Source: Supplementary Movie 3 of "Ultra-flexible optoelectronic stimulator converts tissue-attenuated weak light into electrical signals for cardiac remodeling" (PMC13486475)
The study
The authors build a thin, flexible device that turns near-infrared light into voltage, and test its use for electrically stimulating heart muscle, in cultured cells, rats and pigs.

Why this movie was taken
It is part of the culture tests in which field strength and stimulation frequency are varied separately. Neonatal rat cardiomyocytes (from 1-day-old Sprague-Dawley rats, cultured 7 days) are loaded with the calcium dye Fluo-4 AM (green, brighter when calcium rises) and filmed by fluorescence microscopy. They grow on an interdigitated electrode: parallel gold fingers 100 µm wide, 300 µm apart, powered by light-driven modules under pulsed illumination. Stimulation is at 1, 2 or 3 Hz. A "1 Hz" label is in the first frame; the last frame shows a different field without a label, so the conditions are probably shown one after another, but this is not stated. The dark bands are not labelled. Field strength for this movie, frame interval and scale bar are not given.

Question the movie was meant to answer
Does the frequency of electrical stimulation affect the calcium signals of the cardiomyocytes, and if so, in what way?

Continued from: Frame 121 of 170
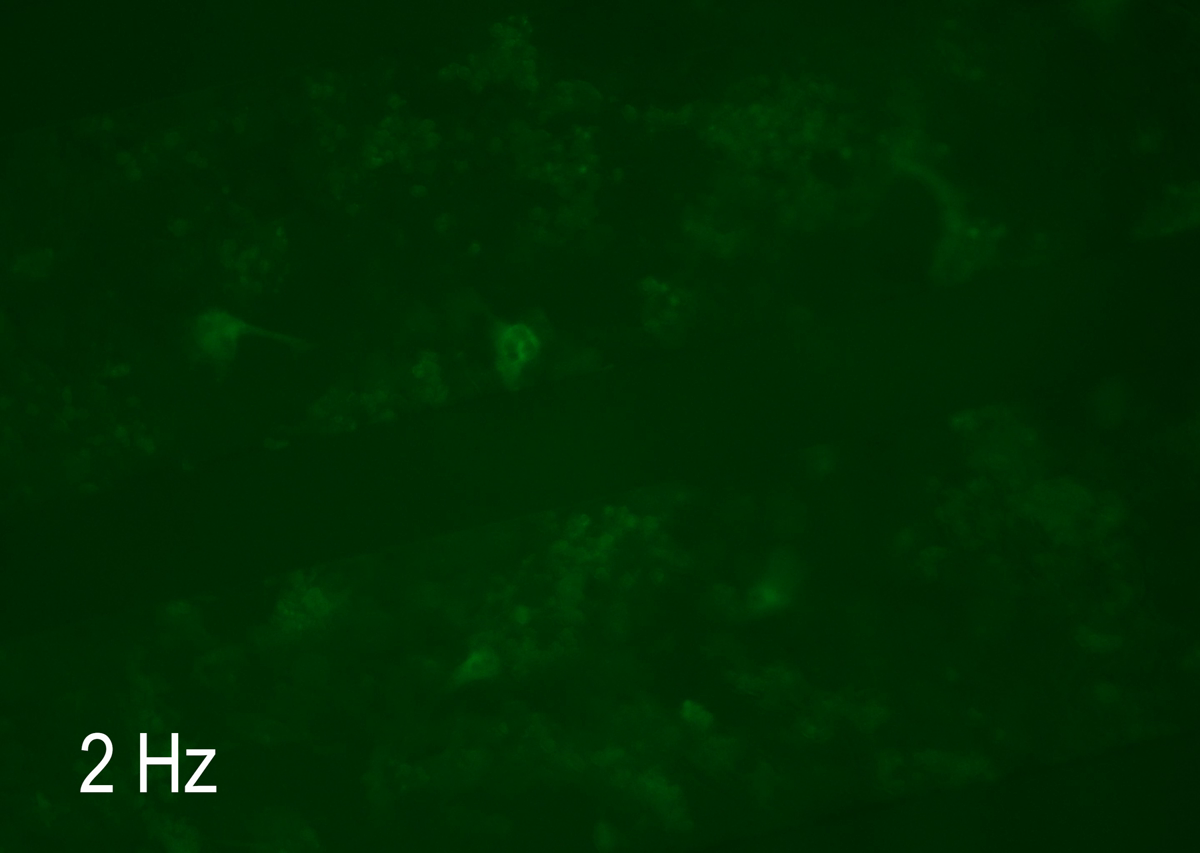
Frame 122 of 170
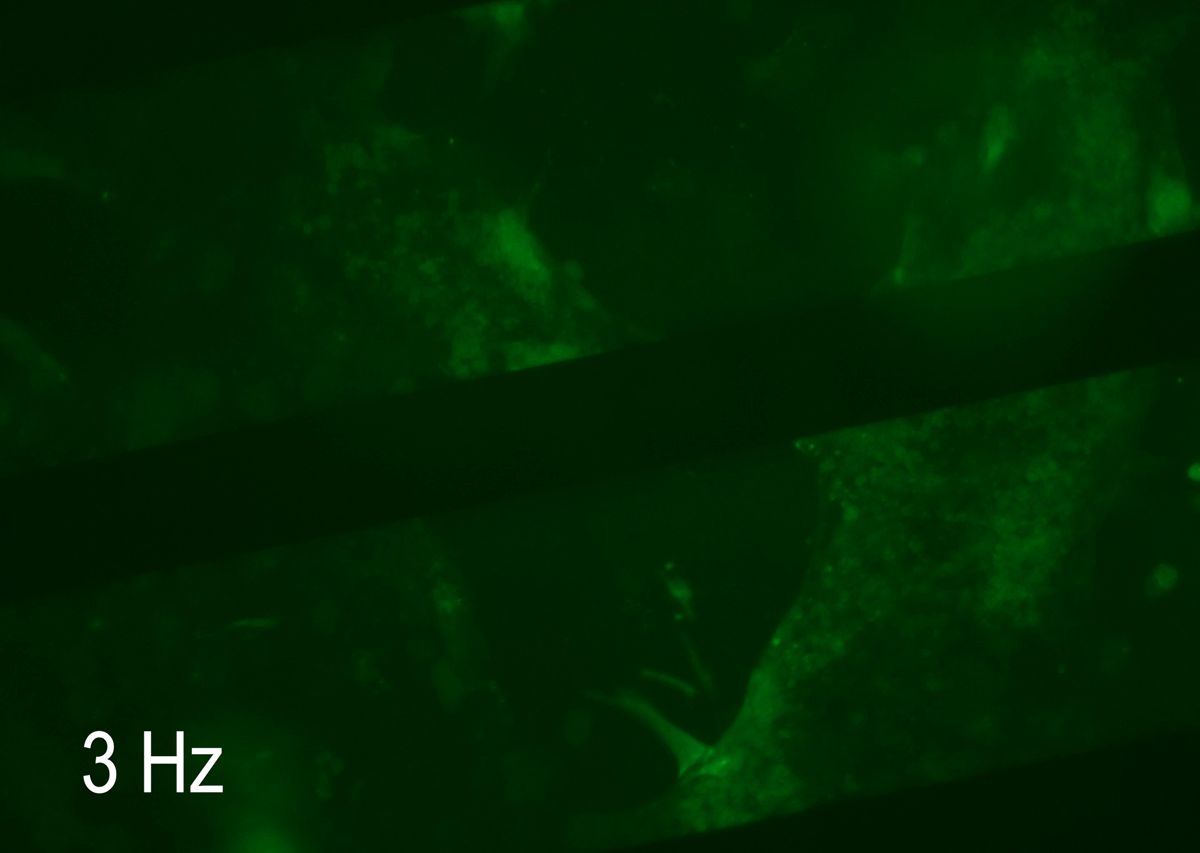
The movie has cut to the 3 Hz label and another set of cardiomyocytes, so nothing between these two frames is a response to faster pacing. At 3 Hz, pulses would come about every 333 ms. In cardiomyocytes generally, this leaves less time for L-type channels and ryanodine receptors to recover and for SERCA to refill the stores, so raised diastolic calcium, alternating transients or dropped beats become more likely.

The cells here form larger continuous sheets than in the 2 Hz field, probably with better local gap-junction coupling. Fluo-4 signal is strongest in a few compact cells in the upper lane and in the forked strand at the lower sheet's tip, but one frame cannot separate a transient from high resting calcium or dye loading. Sheets meet both edges of the central finger, and an opaque finger could hide cells joining them, so synchrony across it would again be weak evidence for field pacing.

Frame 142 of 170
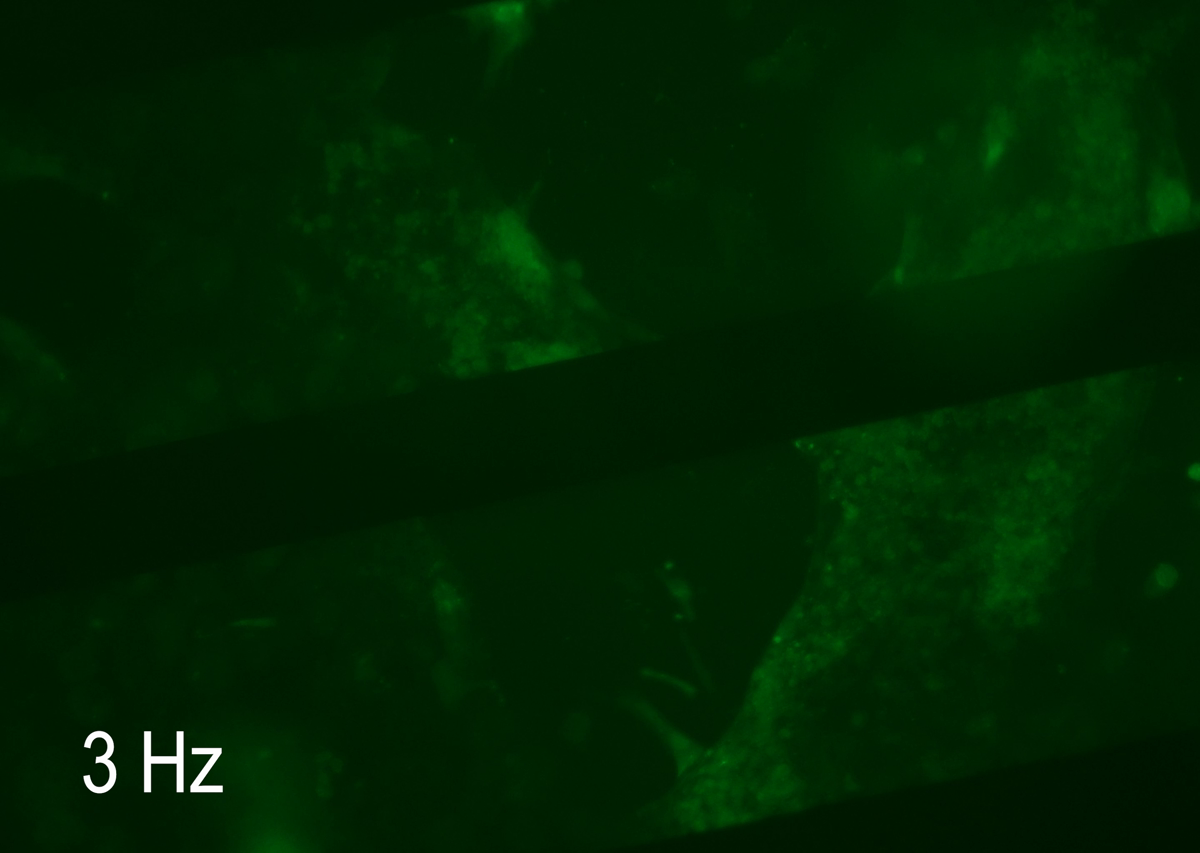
The responsive cardiomyocytes are cycling calcium fast and together. The forked strand, the small cell with a thin process in the bare gap beside it, the spindle-shaped cell across the finger and slender cells at the upper left sheet's edge all raise Fluo-4 signal near frames 128, 132, 136 and 140 and drop between, so all are low now. Four frames is shorter than the six under 2 Hz. Each exposure is held for two frames, so every beat is caught as one high and one low exposure; the regular alternation is beat and rest, and transient shape cannot be read. Signal drops after each beat, so SERCA and the sodium-calcium exchanger still remove much of the calcium.

The cell at the upper finger's edge peaks at 126 and 134 and is rising again now, always while the others are low. Its spacing, about eight frames, is twice theirs, so it may respond to every second beat, as a myocyte does when it has not recovered in time for the next stimulus; slower spontaneous beating is the alternative.

The large sheets and the compact cell on the finger's edge barely pulse and slowly fade, as bleaching would produce. The sheets may contain non-myocytes or uncaptured cells.

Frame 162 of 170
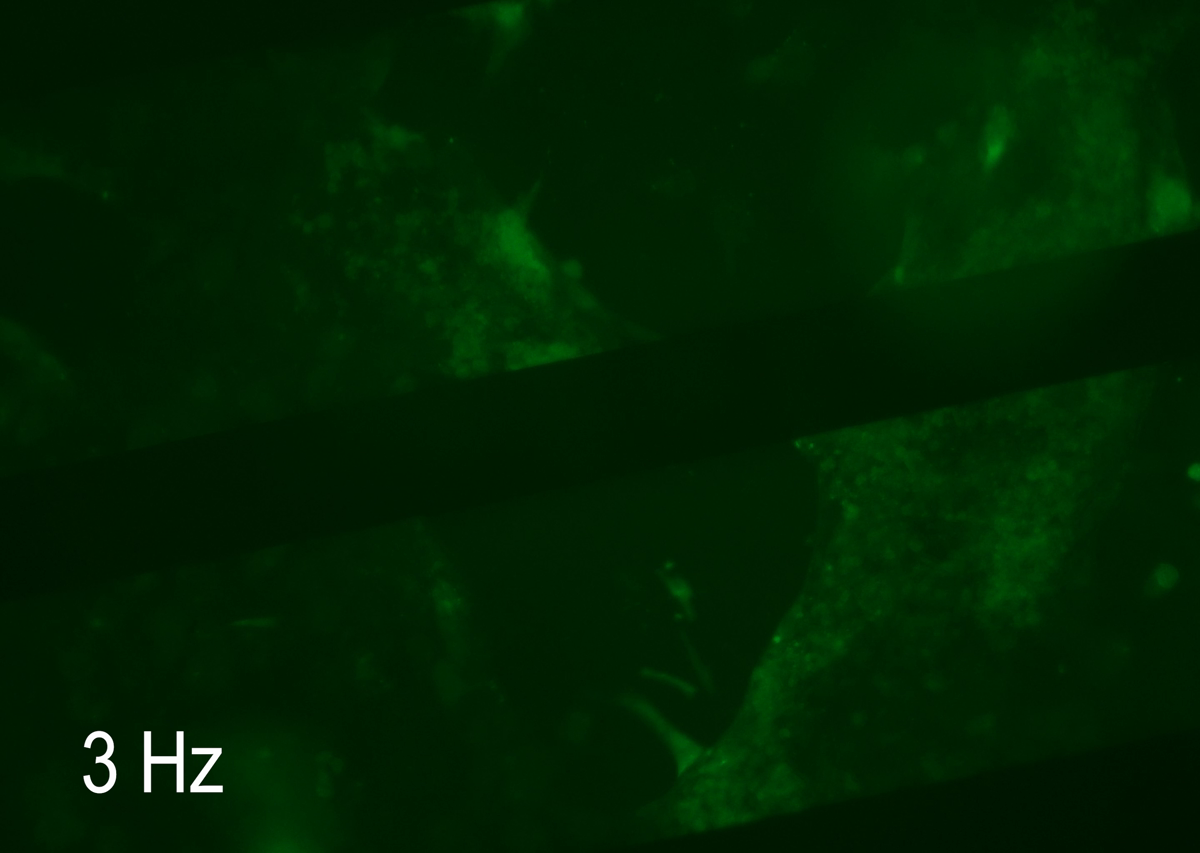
The cardiomyocytes keep beating, although some look as if they fade and return. The forked strand still gives large Fluo-4 peaks at frames 144, 148 and 152, then weaker ones, and is moderately raised again at 162. The small cell beside it, the spindle-shaped cell across the finger and the slender cells at the sheet's edge swing less and less, become almost flat near 150 to 154, then regain size at 158 and 162. Their peaks have by then slipped by one exposure from the earlier four-frame series. A steady rhythm slightly different from four frames would produce this when caught by only two exposures per beat, so the fading is probably a sampling effect and not a pause or failing release. The strand fades later than the others, which fits a small timing offset between cells on the same rhythm.

The cell at the upper finger's edge continues at about eight-frame spacing, peaking at 144, 152 and 160. Its regularity through the apparent fade supports a steady rhythm in this culture, with that cell firing on every second beat.

The sheets still show no clear transients, and repeated return to a low level argues against progressive calcium overload.

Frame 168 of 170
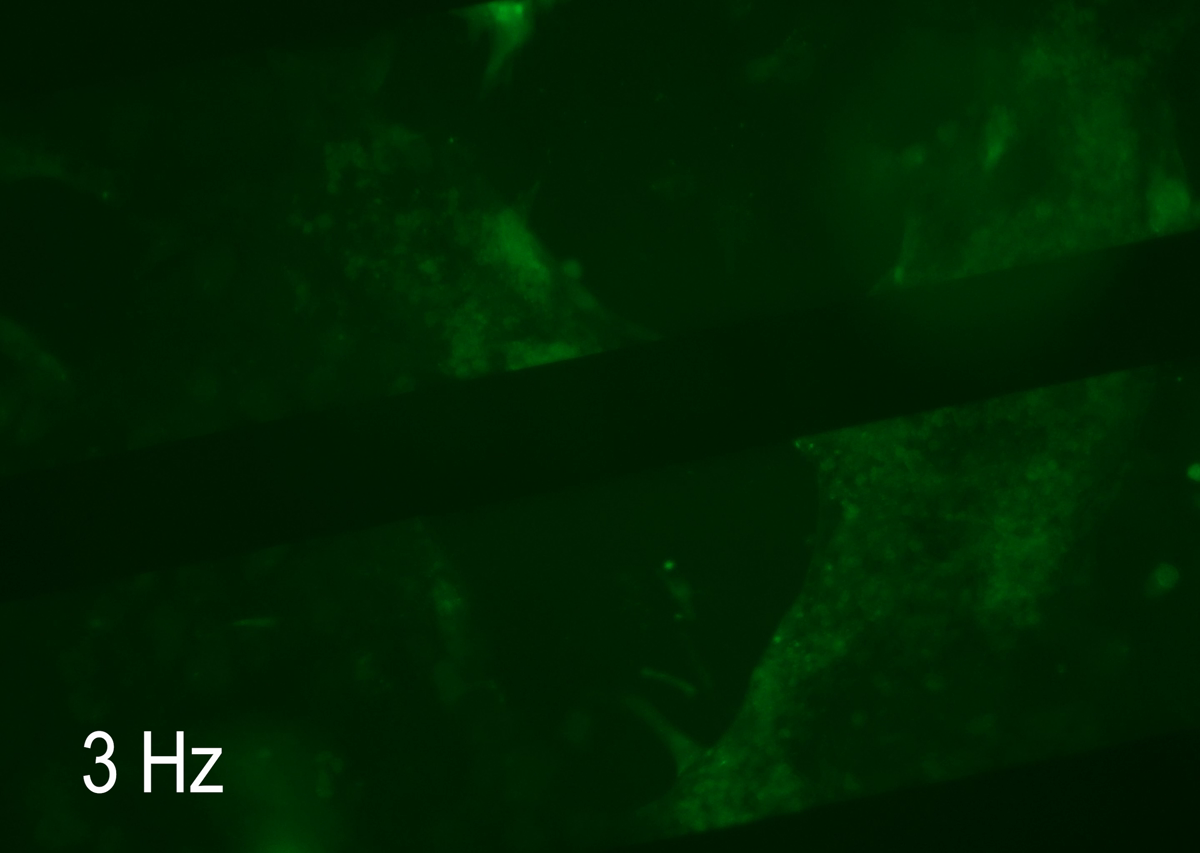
The responsive cardiomyocytes cycle calcium together. The forked strand, the small cell beside it and the spindle-shaped cell across the finger have raised Fluo-4 signal at the start, are low two frames later, rise again at frame 166 and are low now. Slender cells at the upper left sheet's edge follow the same course, while the larger sheets hold steady, so this is not flickering illumination. The swings are growing again in the small and spindle-shaped cells, as expected if exposures are once more falling near the peaks.

Peaks about four frames apart, against six under 2 Hz, would fit faster pacing if the frame interval is unchanged, but without a pulse marker they cannot prove 1:1 following. SERCA and the sodium-calcium exchanger still clear much of each rise.

The cell at the upper finger's edge brightens strongly just as the others dim. This peak comes eight frames after its last, again twice the others' spacing and again in their low phase. A 2:1 response with a fixed delay explains both better than unrelated beating would, although a slower spontaneous rhythm that happens to match cannot be excluded.

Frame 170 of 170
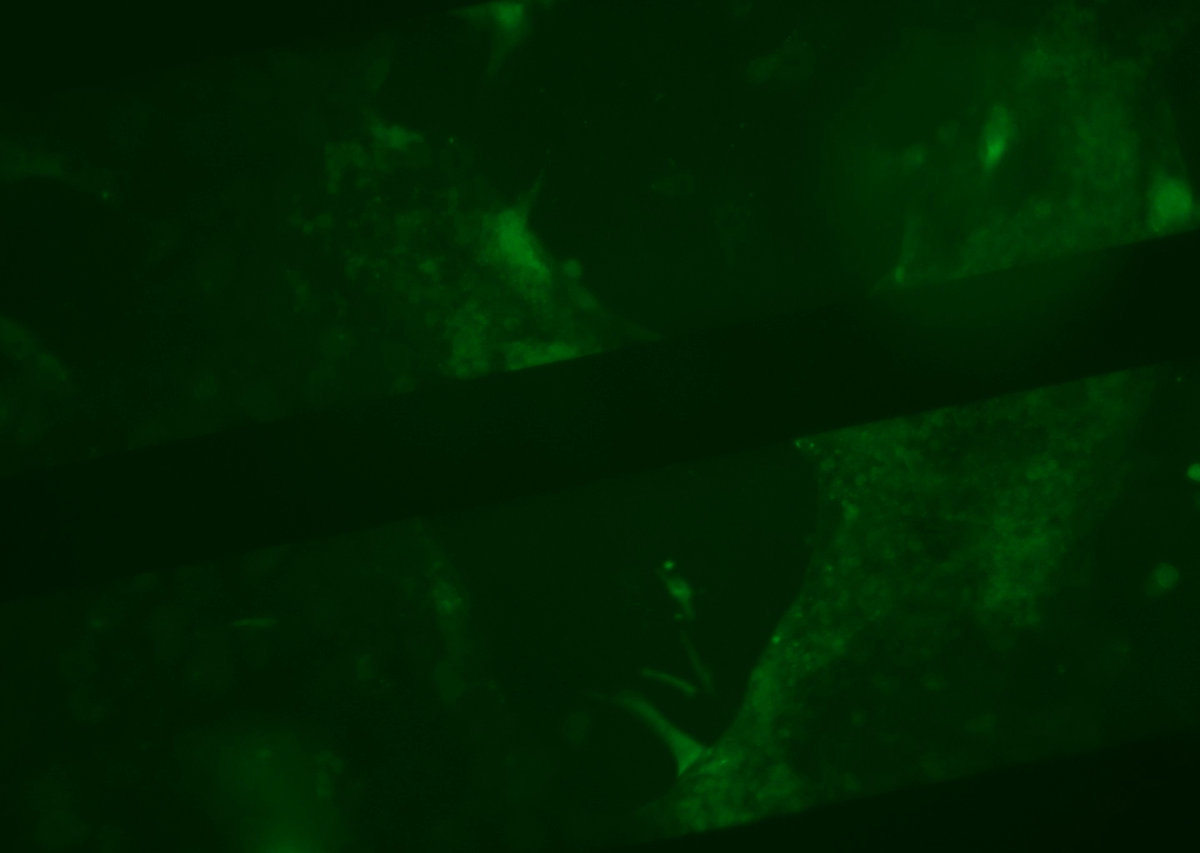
The responsive cardiomyocytes fire together once more: the forked strand, the small cell beside it, the spindle-shaped cell across the finger and the slender cells at the upper left sheet's edge all raise Fluo-4 signal from their low level two frames ago. The field is unchanged although the label has gone, and the sheets stay steady. With the earlier peaks, this continues the roughly four-frame rhythm. Each rise still follows partial clearance, so stores probably refill enough for repeated release.

The cell at the upper finger's edge has dimmed as the others brighten. It keeps a fixed place in their cycle but fires only about every eight frames, so it probably answers every second beat and does not share their full rate.

The main spacing has gone from about eight frames under 1 Hz to six under 2 Hz and four under 3 Hz. Six to four is the ratio expected if cells follow 2 and 3 Hz, but 1 Hz would then need about twelve, so the 1 Hz cells were probably beating on their own. Different fields and an unknown frame interval leave frequency following suggested, not shown.

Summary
Depolarised cardiomyocytes release calcium from the sarcoplasmic reticulum, helped by entry through L-type channels, then clear it with SERCA and the sodium-calcium exchanger. This is known from other work; the movie shows only the resulting Fluo-4 rises and falls. Under 1 Hz (frames 22–71), the V-shaped strand and a branched cell across the central finger beat about every eight frames, while elongated cells fired at 30, 48 and 66 on a slower rhythm of their own. Under 2 Hz (72–121), in a new field, the ring-like cell, tailed cell and curved strand beat together about every six frames from the start. Under 3 Hz (122–170), in a third field, the forked strand, its small neighbour and the spindle-shaped cell beat about every four frames throughout; an apparent fade around 150–158 is probably a sampling effect, because each exposure is held for two frames. Most patches and sheets showed no clear transients. Calcium fell repeatedly, without progressive overload.

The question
The movie answers this partly. The main calcium rhythm quickens from about 7.8 frames (1 Hz) to 6.2 (2 Hz) and about 4.2 (3 Hz). The last two are in the 3:2 ratio expected if cells follow the pulses. On that scale 1 Hz should give about 12.5 frames, yet no measured cell beats at that interval: the strand is faster and the elongated cells, at 18, slower. A likely reading is that pacing captures cells only when it outruns their own rhythm; cultured neonatal rat cells beat spontaneously at 0.5–2 Hz (PMC3614864). Synchrony across a finger is not evidence of pacing, since the study's 0 V/cm culture also fires together on both sides of one. Each frequency uses a different field, without an unpaced period, pulse marker or stated frame interval, and 3 Hz is close to the sampling limit. Frequency probably affects beat timing; one-to-one following is not shown, and amplitudes cannot be compared.

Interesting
First, under 3 Hz the cell at the upper finger's edge fires every eight or so frames (126, 134, 144, 152, 160, 168), twice its neighbours' interval and always in their low phase. It probably responds 2:1 because it recovers slowly; slow spontaneous beating could mimic this. Confidence is moderate. Step the rate from 1 to 3 Hz in this same cell, imaging faster with a pulse marker.

Second, the large sheets stay nearly steady while slender cells at their margins cycle. The sheets may be mostly fibroblasts, or myocytes that were not captured. The contrast is clear; identity is a guess. Stain the same field for cardiac troponin T and vimentin, and raise field strength.

Third, under 1 Hz two groups keep different, steady rhythms, about 8 and 18 frames, and the elongated cells slip steadily relative to the strand. This suggests uncoupled spontaneous pacemaking with weak capture. Confidence is high for the two rhythms, moderate for the cause. Record the same field with pacing off and on, and find the lowest rate and field that lock both groups.

